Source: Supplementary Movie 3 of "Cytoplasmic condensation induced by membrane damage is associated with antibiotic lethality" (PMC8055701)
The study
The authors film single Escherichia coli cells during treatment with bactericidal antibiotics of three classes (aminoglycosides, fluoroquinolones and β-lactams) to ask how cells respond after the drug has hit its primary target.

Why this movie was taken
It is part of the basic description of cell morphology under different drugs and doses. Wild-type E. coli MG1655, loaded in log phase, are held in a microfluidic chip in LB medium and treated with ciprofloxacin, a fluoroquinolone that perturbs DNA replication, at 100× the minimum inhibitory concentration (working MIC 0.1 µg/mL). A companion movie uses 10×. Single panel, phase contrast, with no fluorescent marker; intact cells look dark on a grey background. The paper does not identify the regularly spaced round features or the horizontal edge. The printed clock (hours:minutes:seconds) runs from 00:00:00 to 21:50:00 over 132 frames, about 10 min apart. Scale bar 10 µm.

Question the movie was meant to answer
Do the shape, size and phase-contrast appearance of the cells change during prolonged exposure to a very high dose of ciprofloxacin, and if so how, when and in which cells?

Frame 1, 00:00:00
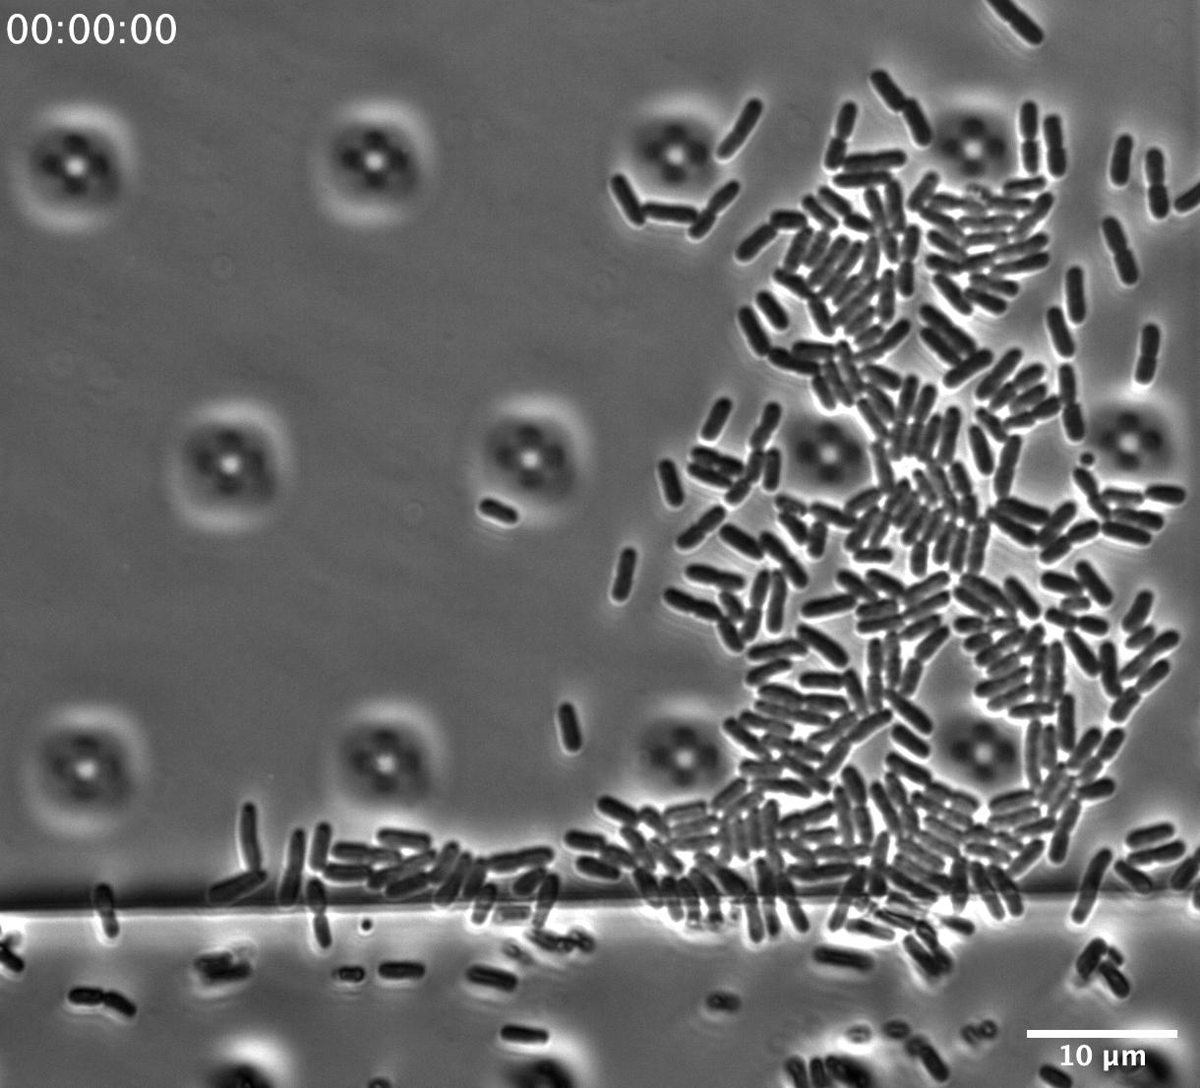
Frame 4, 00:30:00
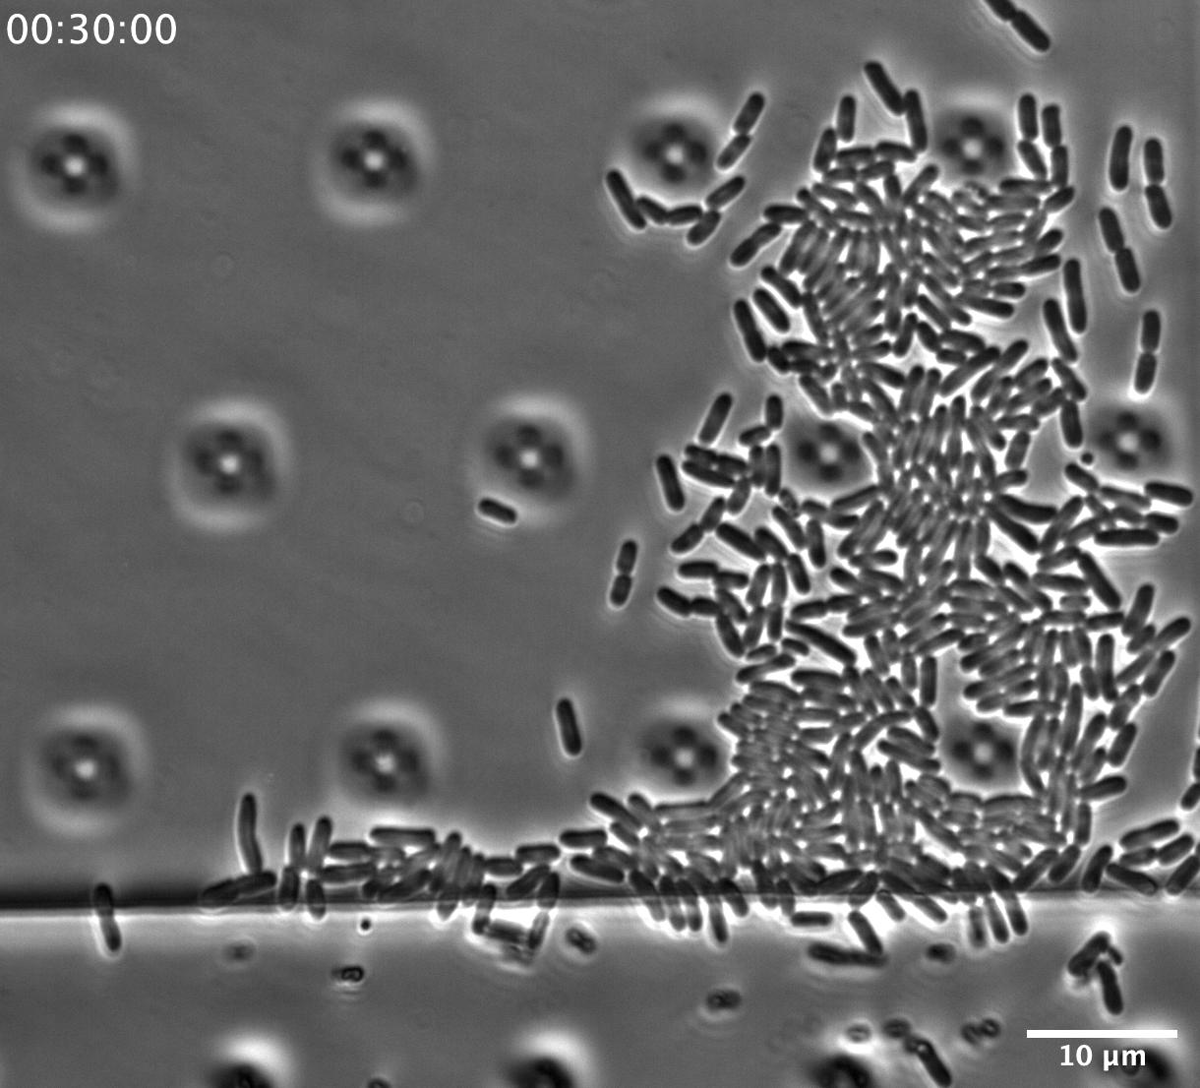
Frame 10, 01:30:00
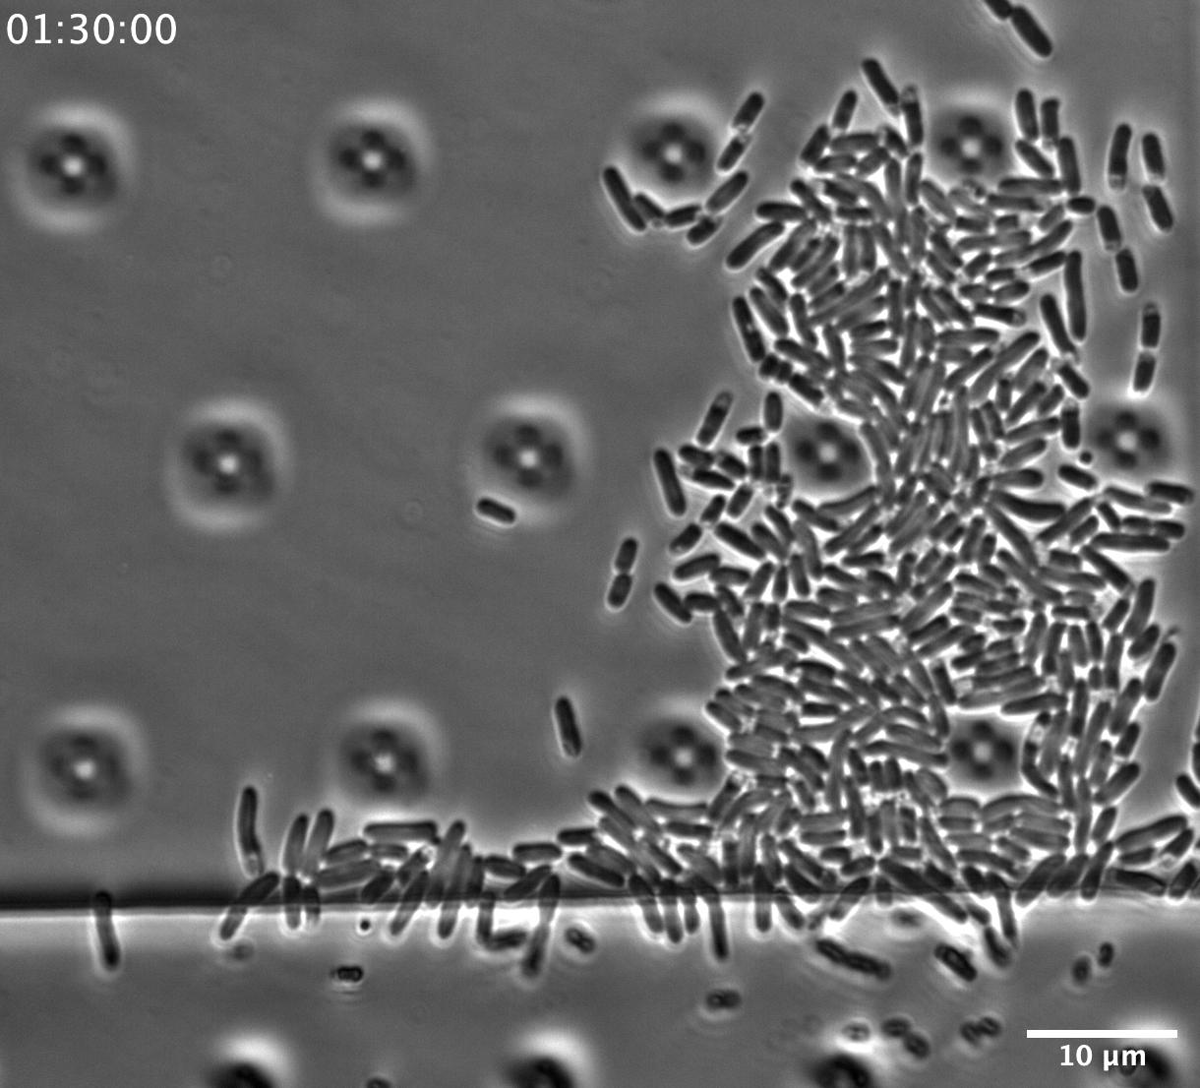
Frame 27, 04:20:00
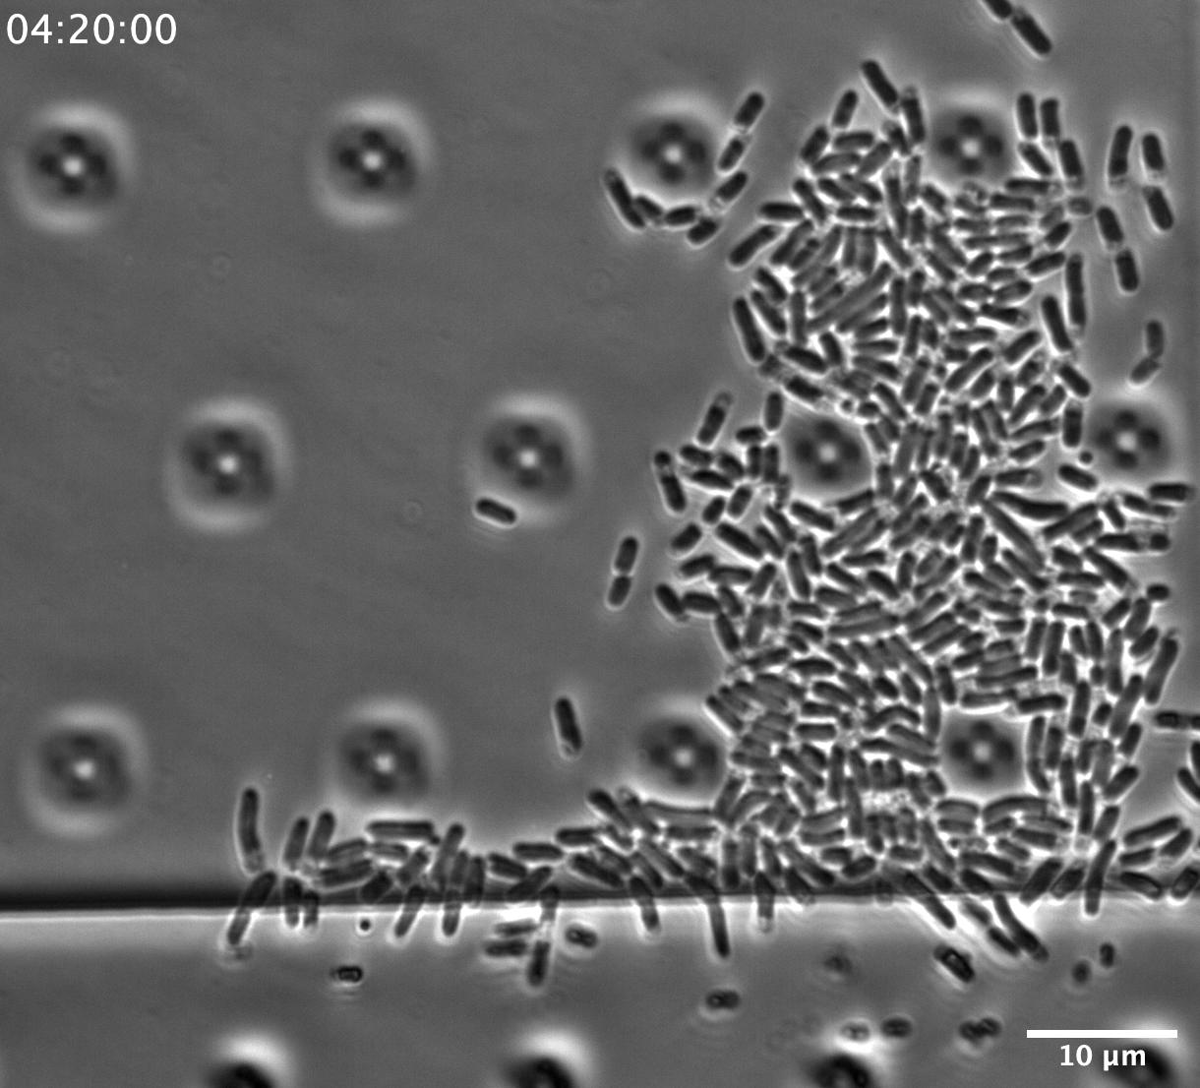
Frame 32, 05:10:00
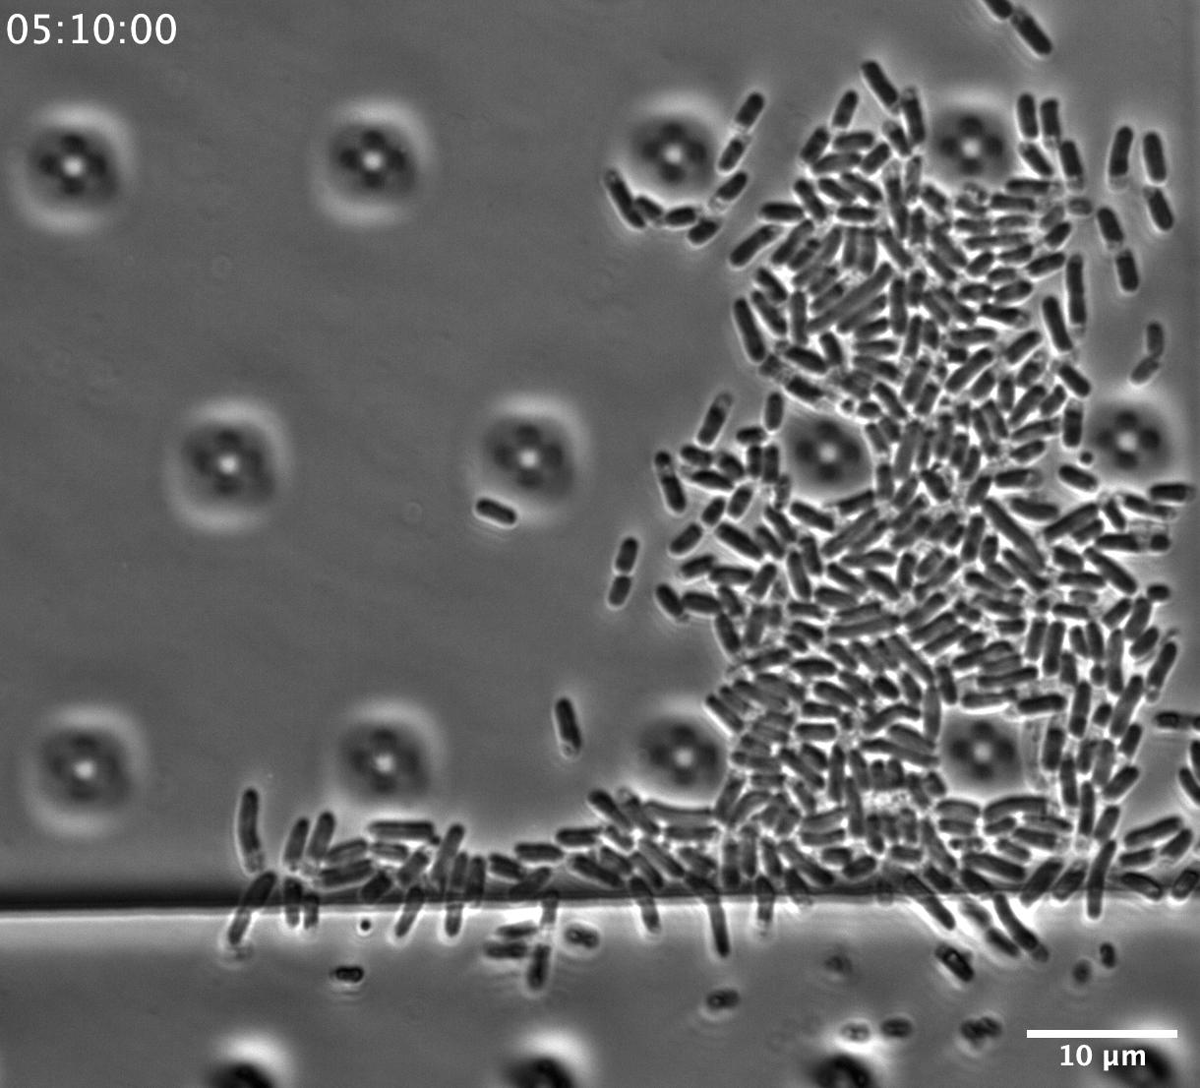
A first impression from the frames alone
Cytoplasm retracts from the wall in many cells within about 10-30 min of growth arrest, far more synchronously than the later deaths. Seen: elongation fades by about 01:00-01:10, and by 01:20-01:30 pale zones open at poles or mid-cell in loose and packed cells. By about 02:30-03:00 the packed layer has become separated, shorter, darker bodies within an unchanged layer outline. Established: plasmolysis-like retraction needs water to leave the cytoplasm, and external osmolarity or loss of internal solutes can cause it. Inference: the close coupling to arrest suggests a population-wide loss of turgor or ion balance soon after synthesis stops, as a first phase separate from the staggered emptying later. DNA-targeting drugs are not usually pictured as deflating cells. A shared change in medium osmolarity or flow is the main rival explanation.

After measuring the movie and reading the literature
High-dose ciprofloxacin: abrupt cell-by-cell cytoplasm collapse, already published
Between about 1 and 2.5 hours into the movie, the contents of each of 11 closely followed bacteria or sister pairs abruptly pulled away from the wall, in at least 6 of 11 while still lengthening, which is the "cytoplasmic condensation" that the source paper is about.

First, what could not be tested: there is no untreated chip for the same hours, no second 100x movie, and no wall or leak marker, so the cause at this dose is inferred.

The retraction itself is real. From frame 7 (01:00) pale gaps open at the poles or middle of bacteria in loose and packed areas. Pillars, background and registration are steady, and the display step at frame 33 comes later. All 11 usable loose cells or sister pairs collapse in frames 7-16, each within one 10-minute step. In 8 of 9 followed to the end, a second transition, when the gap closes or the body pales, falls anywhere from about frame 28 to 87. The first phase is therefore tighter than the second in the cells counted. An automated detector agrees that losses become rare after frame 16 (4/1269 steps), but its early rate (21/130 in frames 6-9) is only modestly above its baseline of 9/105, so it is weak support for a sharp onset. Packed cells were not scored individually.

The order of events needs correcting. The envelope still lengthens in the last interval before collapse in 6 of 11; three are weak or ambiguous, one of which shrinks slightly just before; and two, D and J, had nearly stopped first. So arrest followed by retraction is not the rule here, though it may hold for a minority. The outline is not constant: it shortens by about 3-8.5% in the collapse frame in 8 of 11, as expected if pressure is lost, but a faint wall may be partly mistraced. Onsets differ by up to 90 minutes around one pillar, which argues against a shared osmotic change without excluding it.

Sudden turgor loss is the best reading, at about 80% with membrane leakage as its cause. The leak comes from the source paper's dyes and shocks, mostly at 10x.

That paper already makes this its main result. It names cytoplasmic condensation, calls the cells plasmolyzed, says higher doses act earlier while citing this movie, and reports turgor and potassium loss. Fig. 3b,c and the text place the end of elongation at condensation, and Supplementary Fig. 4b shows many condensed short cells at 100x by 3 hours. I read Fig. 2 and Supplementary Fig. 9 by legend only. PMC9927147 reports membrane disruption at high ciprofloxacin in slow or non-growing cells. What remains is the onset spread at 100x in one field, which is a small detail of a published phenomenon.

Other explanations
(a) Shared change in medium osmolarity or flow, about 5-8%. Not excluded, because no untreated chip exists at this time. For: most collapses fall within about an hour. Against: 60-90 min stagger between loose cells in the same medium, abrupt in each. The washout movie lacks a wave but was 10x then drug-free, so it is weak evidence. (b) Arrest of growth or synthesis first, about 10-12% as the general rule, and possible for D and J (2/11). Against: 6/11 lengthen in the last interval. (c) Focus, drift or segmentation artefact, <2% for the phenomenon (and seen by eye); segmentation error does affect the automated counts. (d) Crowding, nutrient or oxygen depletion, <5%: isolated loose cells and pairs collapse too.

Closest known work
PMC8055701 (source, opened): same phenotype, same dose trend, elongation stopping at condensation, turgor-loss mechanism. It differs only in that its numbers are mainly at 10x. PMC9927147 (opened, passages read): stationary-phase E. coli; ciprofloxacin above MIC arrests growth within 2 h and killing shifts from lysis to membrane disruption at high dose, in non-growing or slow cells, which is nearer to the reader's order than most of my counted cells. PMC12462666 (search opening only): DNA supercompaction, a nucleoid change. PMC10896071 (search opening only): heterogeneous morphology under levofloxacin in P. aeruginosa. What is left as new: only the onset spread at 100x in one field.

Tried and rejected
Whole-colony watershed tracking: false onsets from object splits, 17/58 without onset. A first main-versus-washout detector returned no output. The simplified one ran but had a high early baseline (9/105) and an intensity threshold not rescaled for the brighter washout background (104 against about 91), so it is weak support. Axis L missed its cell and was discarded. Edges failed in K and at one frame in E; G edges jump by 3-4 px after collapse. My first version said envelope shortening of 4-8% and growth into collapse in 'most' cells; the counts narrow these to about 3-8.5% in 8/11 and 6/11.

